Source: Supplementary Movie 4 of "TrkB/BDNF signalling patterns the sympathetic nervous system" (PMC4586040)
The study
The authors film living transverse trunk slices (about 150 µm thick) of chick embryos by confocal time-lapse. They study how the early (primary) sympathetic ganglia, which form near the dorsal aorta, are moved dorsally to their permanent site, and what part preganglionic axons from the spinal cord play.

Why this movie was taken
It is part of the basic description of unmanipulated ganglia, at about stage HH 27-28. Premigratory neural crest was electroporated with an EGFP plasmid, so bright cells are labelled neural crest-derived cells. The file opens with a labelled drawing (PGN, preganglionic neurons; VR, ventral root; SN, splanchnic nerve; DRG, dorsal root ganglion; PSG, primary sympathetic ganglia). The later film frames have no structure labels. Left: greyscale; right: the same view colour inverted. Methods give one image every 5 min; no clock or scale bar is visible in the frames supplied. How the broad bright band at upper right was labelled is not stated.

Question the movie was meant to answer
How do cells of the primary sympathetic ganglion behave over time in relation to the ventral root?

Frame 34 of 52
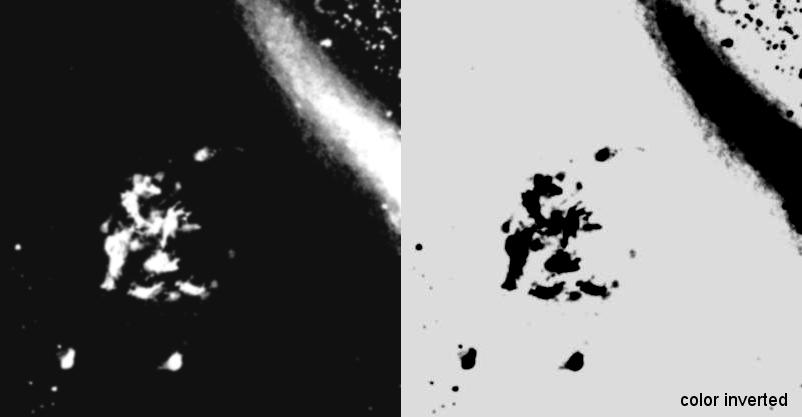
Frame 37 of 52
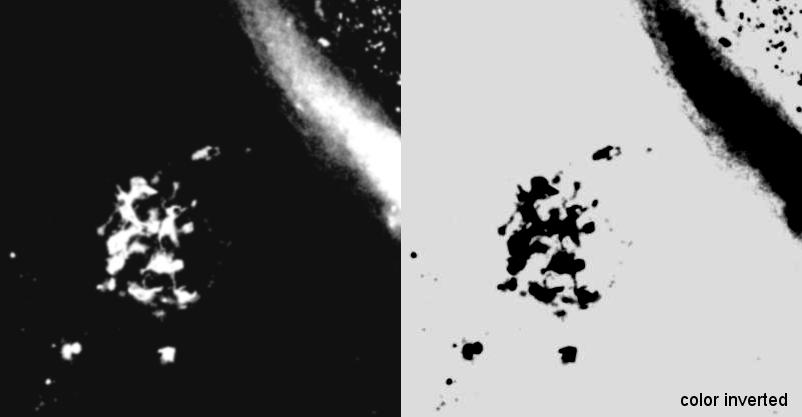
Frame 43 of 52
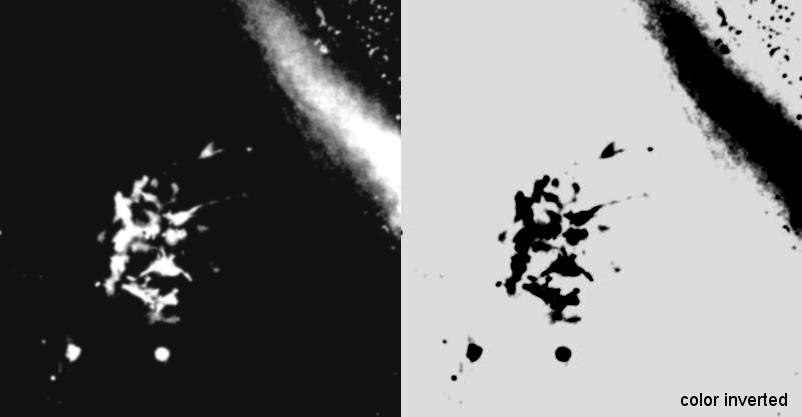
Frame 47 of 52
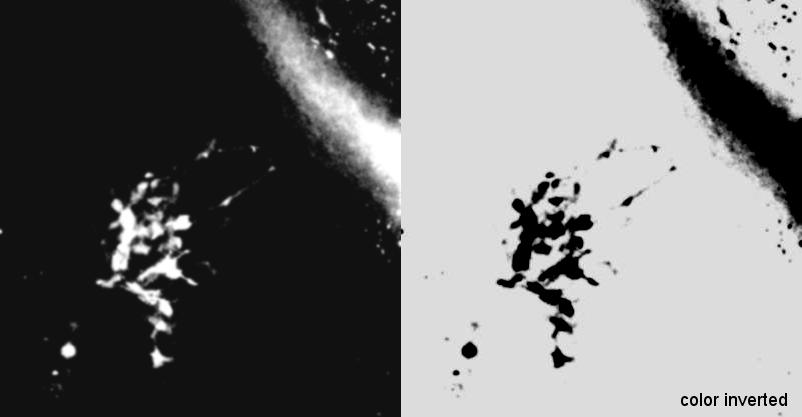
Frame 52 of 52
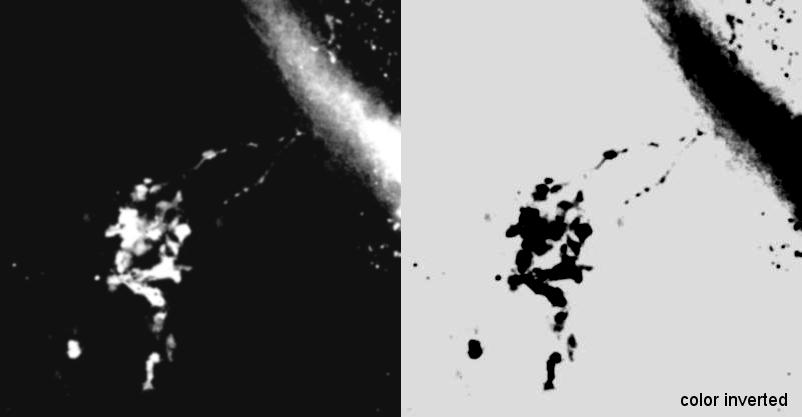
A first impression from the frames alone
A group of labelled puncta appears at the ventral root's edge and spreads into the gap while ganglion processes are crossing it. Seen: early images (26-35) show essentially one bright spot at this edge. From about 37-38 several spots sit in it. From 43-46 spots lie beyond the edge, and by 47-52 a loose group of roughly eight occupies formerly dark tissue on the ganglion side, slightly farther out with time. The earlier notes did not describe this. Inference: these could be beads or tips of fine processes leaving the root (labelled crest-derived glia, or axons if the root label is axonal), making the approach two-sided. They could also be small labelled fragments, phagocytic debris, or structures entering the focal plane. Established: Schwann cell precursors are crest-derived and accompany outgrowing nerves, so an EGFP-positive glial source is possible.

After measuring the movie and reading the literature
Glowing specks leave a nerve's edge together
In one film of a living chick embryo slice, about eight tiny glowing specks leave the edge of a developing nerve together and drift downward over roughly 45 minutes, past rather than toward the nearby ganglion; what they are is untested, though bright parts of dim cells or processes hidden by the display setting fit best.

What these specks are cannot be tested here: there is no marker, z-stack or unclipped image. What can be said is that they exist and move, once, in one film.

As ganglion processes reach the ventral root, small labelled puncta come out of the root's fuzzy rim about 175 µm away (scale inferred from Fig 2e) and move ventrally into dark tissue. The first is free by frames 41-42, the main group by 43-46; spots called at 37-38 are texture within the rim. By frames 46-52 nine to twelve spots lie in the box.

All 8 of 8 hand-linked tracks go ventrally, though one nearly stops after frame 48. Over the last eight intervals the group advanced 31 px while root, ganglion and outer debris moved net 3 px or less along that axis. Five to eight spots share each step from frame 44, usually against 0-3 without a shift, but one step is 8 against 6, and I ran no chance baseline. The group is not rigid: one pair keeps its spacing while the trailing spot catches up, shortening a 37 px chain to 19 px as its rear goes about 30 px off the root.

The proposed two-sided approach is not supported. Three of three tracks head about 70 degrees away from the ganglion, whereas preganglionic axons in Movie 5 form a continuous bundle pointing at it.

The looser idea, beads or tips of fine processes or cells leaving the root, fits best, at about even odds. The display is clipped to a flat floor. Of two unoperated movies with the root in view, Movie 5 gives a partial parallel: one dim beaded process ends in bright dots, withdraws and leaves one or two behind, and labelled cell bodies come off the edge; Movie 3 shows no such group. Clipping Movie 5 at one chosen level turned the process into isolated dots. Clipping can create this appearance; it is not shown that it did.

Against this reading, the dots match debris in size, so debris carried by an unlabelled phagocyte remains a strong rival. Local deformation or refocusing is less likely but open, since the rim recedes late in this corner.

The paper does not mention the event, and Fig 2c-f appears cropped short of it. In the nearest paper opened, mouse Schwann cell precursors travel on motor nerves to sympathetic ganglia and do not leave the nerve once attached. One unmarked case at the frame edge cannot challenge that. Left as new is the single sighting. The deciding test is the unclipped z-stack with glial, axonal and death markers.

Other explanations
1. Fluorescent debris carried by an unlabelled phagocyte, or fragments of a dead cell or withdrawn process, about 27%. For: round, same FWHM as debris dots; the group becomes compact; Movie 5's withdrawal leaves free puncta. Against: outer debris beyond the root stays still while these move, so a carrier is needed. Untested: no death or phagocyte marker.
2. Preganglionic axon tips growing toward the ganglion, making the approach two-sided, about 10%. For: such axons are real (Movie 5, Fig 2g-k), and a dim shaft could be clipped. Against: 3 of 3 tracks head about 70 degrees off the ganglion and a gap opens behind them; the site is about 175 um from the contact point; Movie 5's splanchnic axons are a continuous bundle aimed at the ganglion.
3. Structures entering the focal plane or a local tissue shift, about 12%. For: one projected plane; the rim in this corner recedes late and a body at the frame border also moves ventrally. Against: stepwise tracks over 6-11 frames, opposite in sense to the receding rim, with static neighbouring regions.
4. Noise or compression, about 1%. Against: tracks and block matching.

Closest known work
Nearest, opened in passages: PMC11329663, mouse; Schwann cell precursors on motor nerves contribute sympathetic neurons and glia and move along the white ramus. Same: crest-derived cells travelling on motor nerve near sympathetic ganglia. Differs: the passages read rest on sections and lineage tracing and state that SCPs do not leave the nerve once attached, which counts against free SCPs here.
PMC4586040 (opened): source paper. Same: root-derived extensions meet ganglion processes (Movie 5). Differs: continuous axons aimed at the ganglion, not a ventral-moving group.
Abstract openings only, not opened: PMC3445819, Schwann cells migrate along axons; PMC4109997 and PMC8060502, peripheral glia and axon debris or phagocytosis, a precedent for the debris rival in other settings.
Left as new: only the live sighting, once, of puncta leaving the distal root as a group; no new mechanism.

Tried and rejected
Drift of the whole slice: rejected by block matching. Noise: rejected by tracks and block matching. Fully rigid shift: rejected, chain shortens 37 to 19 px. Start at f37-38: rejected, those spots lie within the root rim. Movement toward the ganglion: rejected for the 3 tracks measured. Spot size as a debris test: not discriminating. The opened gap as proof of detachment: not accepted, because clipping can erase a shaft. Counting spots on the dorsal rim as a control failed: it picks up texture with FWHM 8 px. Lower-right dots as a drift control: unreliable. Six literature searches showed no report of this event. Not run: chance baseline for the common-shift matching; other clipping levels.

